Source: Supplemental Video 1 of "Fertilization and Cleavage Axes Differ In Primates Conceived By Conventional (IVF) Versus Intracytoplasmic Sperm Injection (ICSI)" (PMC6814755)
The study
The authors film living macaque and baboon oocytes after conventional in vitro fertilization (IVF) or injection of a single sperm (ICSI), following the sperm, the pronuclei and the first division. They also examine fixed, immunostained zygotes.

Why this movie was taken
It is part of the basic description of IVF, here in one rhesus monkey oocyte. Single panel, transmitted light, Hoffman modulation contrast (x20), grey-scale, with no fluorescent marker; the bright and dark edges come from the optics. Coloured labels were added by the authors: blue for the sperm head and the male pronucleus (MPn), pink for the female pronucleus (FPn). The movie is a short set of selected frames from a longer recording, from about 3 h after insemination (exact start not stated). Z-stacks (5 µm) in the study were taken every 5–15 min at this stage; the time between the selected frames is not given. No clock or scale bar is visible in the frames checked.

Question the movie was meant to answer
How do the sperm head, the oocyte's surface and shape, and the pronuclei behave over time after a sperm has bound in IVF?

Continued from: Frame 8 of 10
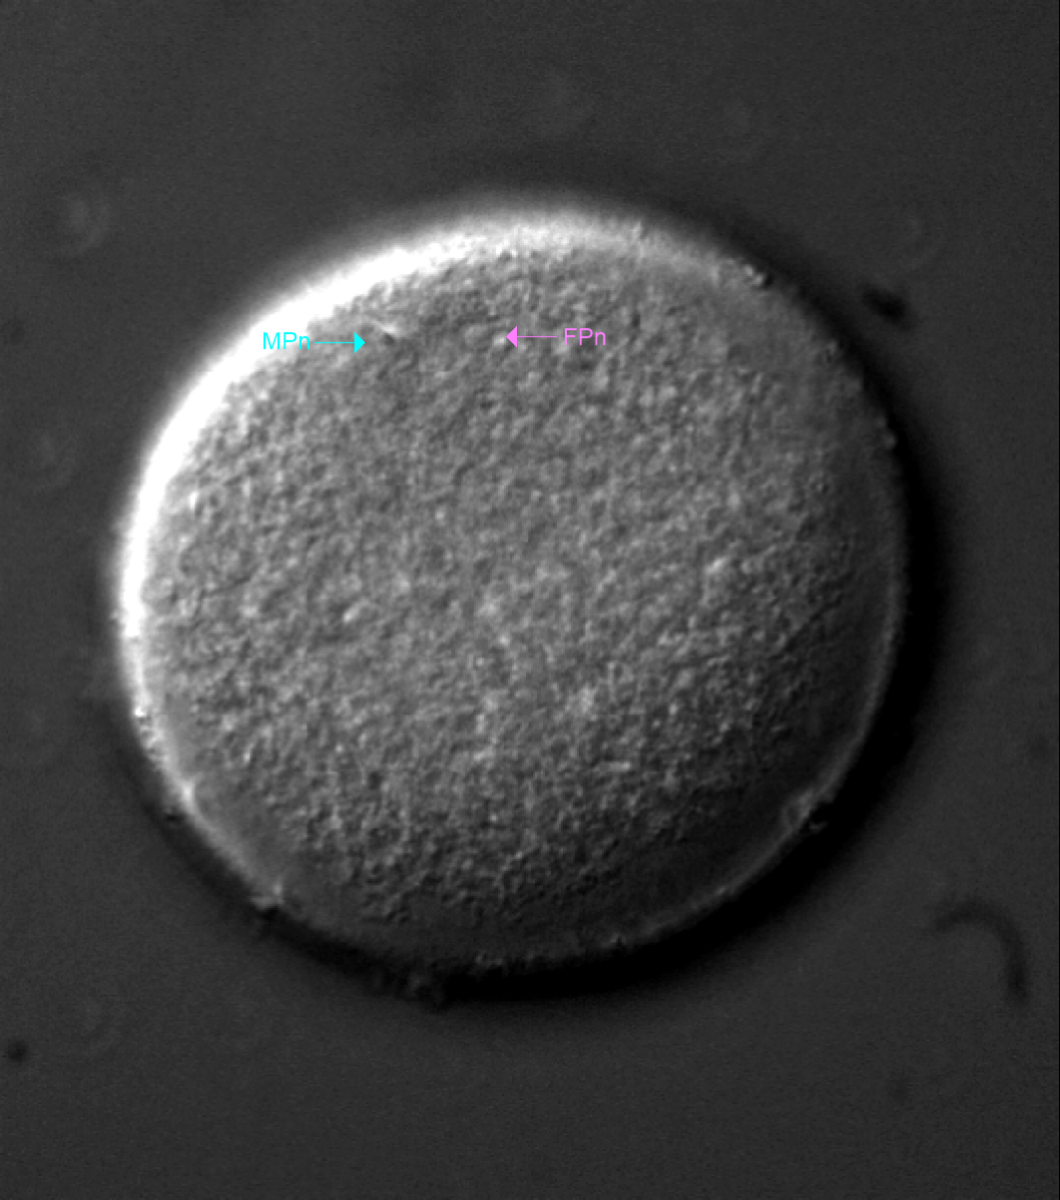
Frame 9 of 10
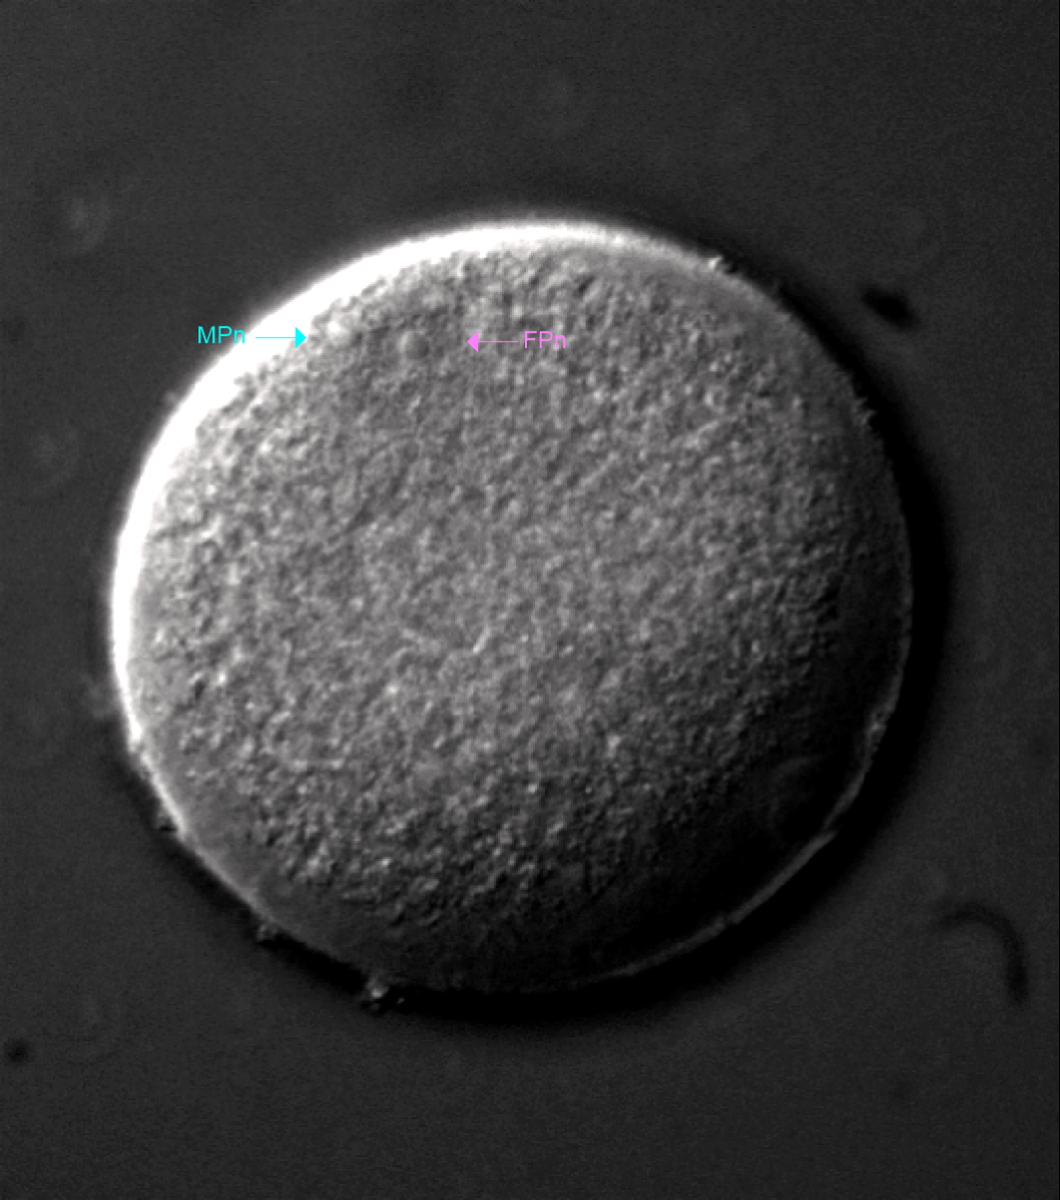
The pronuclear pair stays together and its male member now lies closer to the cortex, so the pair is not centring over this interval. At a typical egg size, the male mark has gone from about 10 to 5 µm from the margin, while the female mark stays about 14-15 µm deep. Both marks swing about 6-8° around the egg, and particles on the neighbouring rim move about 7° the same way, so the pair travels with the overlying cortex. Particles on the rim to the far side of the male pronucleus hardly move, so this is not a simple turn of the whole egg in the focal plane. A tilt, a local cortical movement or a change of focus could all contribute. Real outward movement of the male pronucleus, by microtubules or cortical actin, is possible but unproven.

The marks are now about 22 µm apart, compared with 19 µm, which would fit continued swelling by nuclear import, although label placement limits this. A rounded body about 4 µm wide between them resembles the nucleolar bodies seen in the pronuclei of another zygote in this study, though a vesicle is possible. The sharp streak beside the male pronucleus is no longer recognisable there, and the nearby cortex is still at most slightly flattened.

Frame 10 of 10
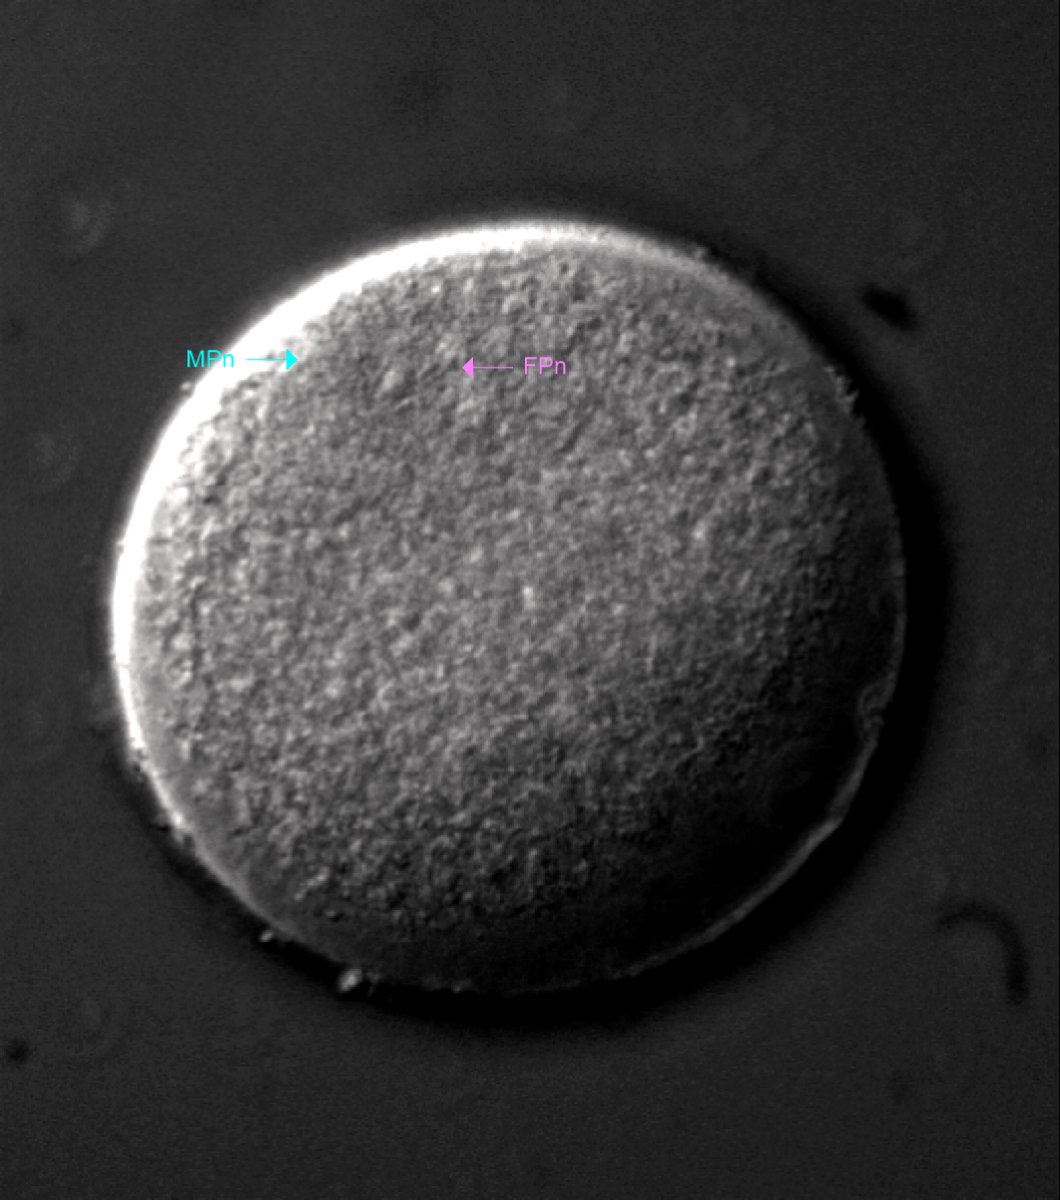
The zygote ends the movie still in the pronuclear stage, with the two pronuclei paired off-centre. Both marks shift together by about 3 µm at a typical egg size and stay about 22 µm apart, so the earlier widening has paused, and the pair probably moves as one unit. Particles on the rim above the pair move the same way by 3-4°, but those at the bottom move the other way, so the egg tilted slightly or its surface shifted unevenly.

The outward trend in the previous note does not continue. The male mark goes from about 5 to 7 µm from the margin and the female mark sits 2-3 µm further in, so that trend was probably tilt or focus rather than sustained transport.

A rounded body remains between the marks and moves broadly with them, now slightly oval. This favours a nucleolar precursor over a loose vesicle, without proving it. No bulge, furrow or clear loss of the pronuclei is seen, so mitotic entry and centring remain untested here.

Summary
This rhesus egg takes up one sperm and becomes a two-pronucleus zygote. Recording starts about 3 h after insemination; with no clock, later events can only be ordered by frame. No zona is visible, so the sperm probably met the oolemma directly. The sperm lies at the egg's edge with its tail outside (1), then appears flatter and further in (2), and is still face-on with its tail outside as it is carried across (3). By 4 it is near the middle of the outline with a straight tail, and by 6 the head is probably inside and back toward the margin. The narrow head of 5 and 6 is still compact, so its protamine-packed chromatin has not obviously swollen. Between 6 and 7 it is replaced by a labelled male pronucleus already near a female one. In other mammals this requires disulphide reduction, protamine-histone exchange and envelope assembly, while egg activation completes meiosis II. Through 10 the pair stays together and off-centre, its marks widening from about 15 to 22 µm at a typical egg size. In human and rhesus eggs, blocking microtubules prevents sperm aster formation and pronuclear apposition (PMC13300789); no aster is visible here. The movie ends before pronuclear breakdown or cleavage.

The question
Partly answered. The sperm head passes from the egg's margin into the cytoplasm, probably with its tail, and stays compact (through 6). The authors describe the cortex rotating toward the egg's middle and the cytoplasm then expanding outward, carrying the sperm to the cortex. The head's path fits this: inward over 1–4, outward over 4–6. A bright pair of surface particles moves outward with it over 4–6. But the focus sinks toward the egg's widest part at the same time, so rotation, expansion and refocusing cannot be separated. The moment of fusion is not shown. The egg remains nearly round, without an obvious entry cone; a slight flattening beside the pronuclei is matched on the opposite side, along the shading axis, so it is not good evidence of a local response. The pronuclei are already close when first labelled (7) and remain paired near the cortex (8–10), so pairing clearly does not require prior centring. Decondensation, female pronuclear origin and approach fall between selected frames.

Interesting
First, the pronuclear pair moves with the cortex over it. Between 8 and 10, both marks and the particles on the neighbouring rim turn by about 10°. A fold on the far margin moves over 20° in the same sense, one side of the rim stays put, and particles at the bottom move about 9° the opposite way. A rigid turn in the focal plane cannot do this; tilt or uneven cortical flow could. Moderately sure of the movement, not of its cause; tracking surface beads and mitochondria in 3D would separate them.

Second, a smooth, granule-poor band lies under the cortex (7–10, hinted at in 6), looking broadest on the side away from the pronuclei. Organelles may be withdrawing inward, as in the cytoplasmic halo of human zygotes, which has been reported to begin opposite the male pronucleus (PMC8620661). Low to moderate confidence, since optical shading lies on that side. Labelled mitochondria, with nocodazole to remove microtubules, would test it.

Third, the fold on the far margin (8–10) could be a local cortical contraction, a polar body remnant or attached debris. The authors place the second polar body site toward the middle of the egg's face, which argues against its being that site unless the egg later rolled. Low confidence; DNA and actin staining with continuous z-stacks from before meiosis II would decide.

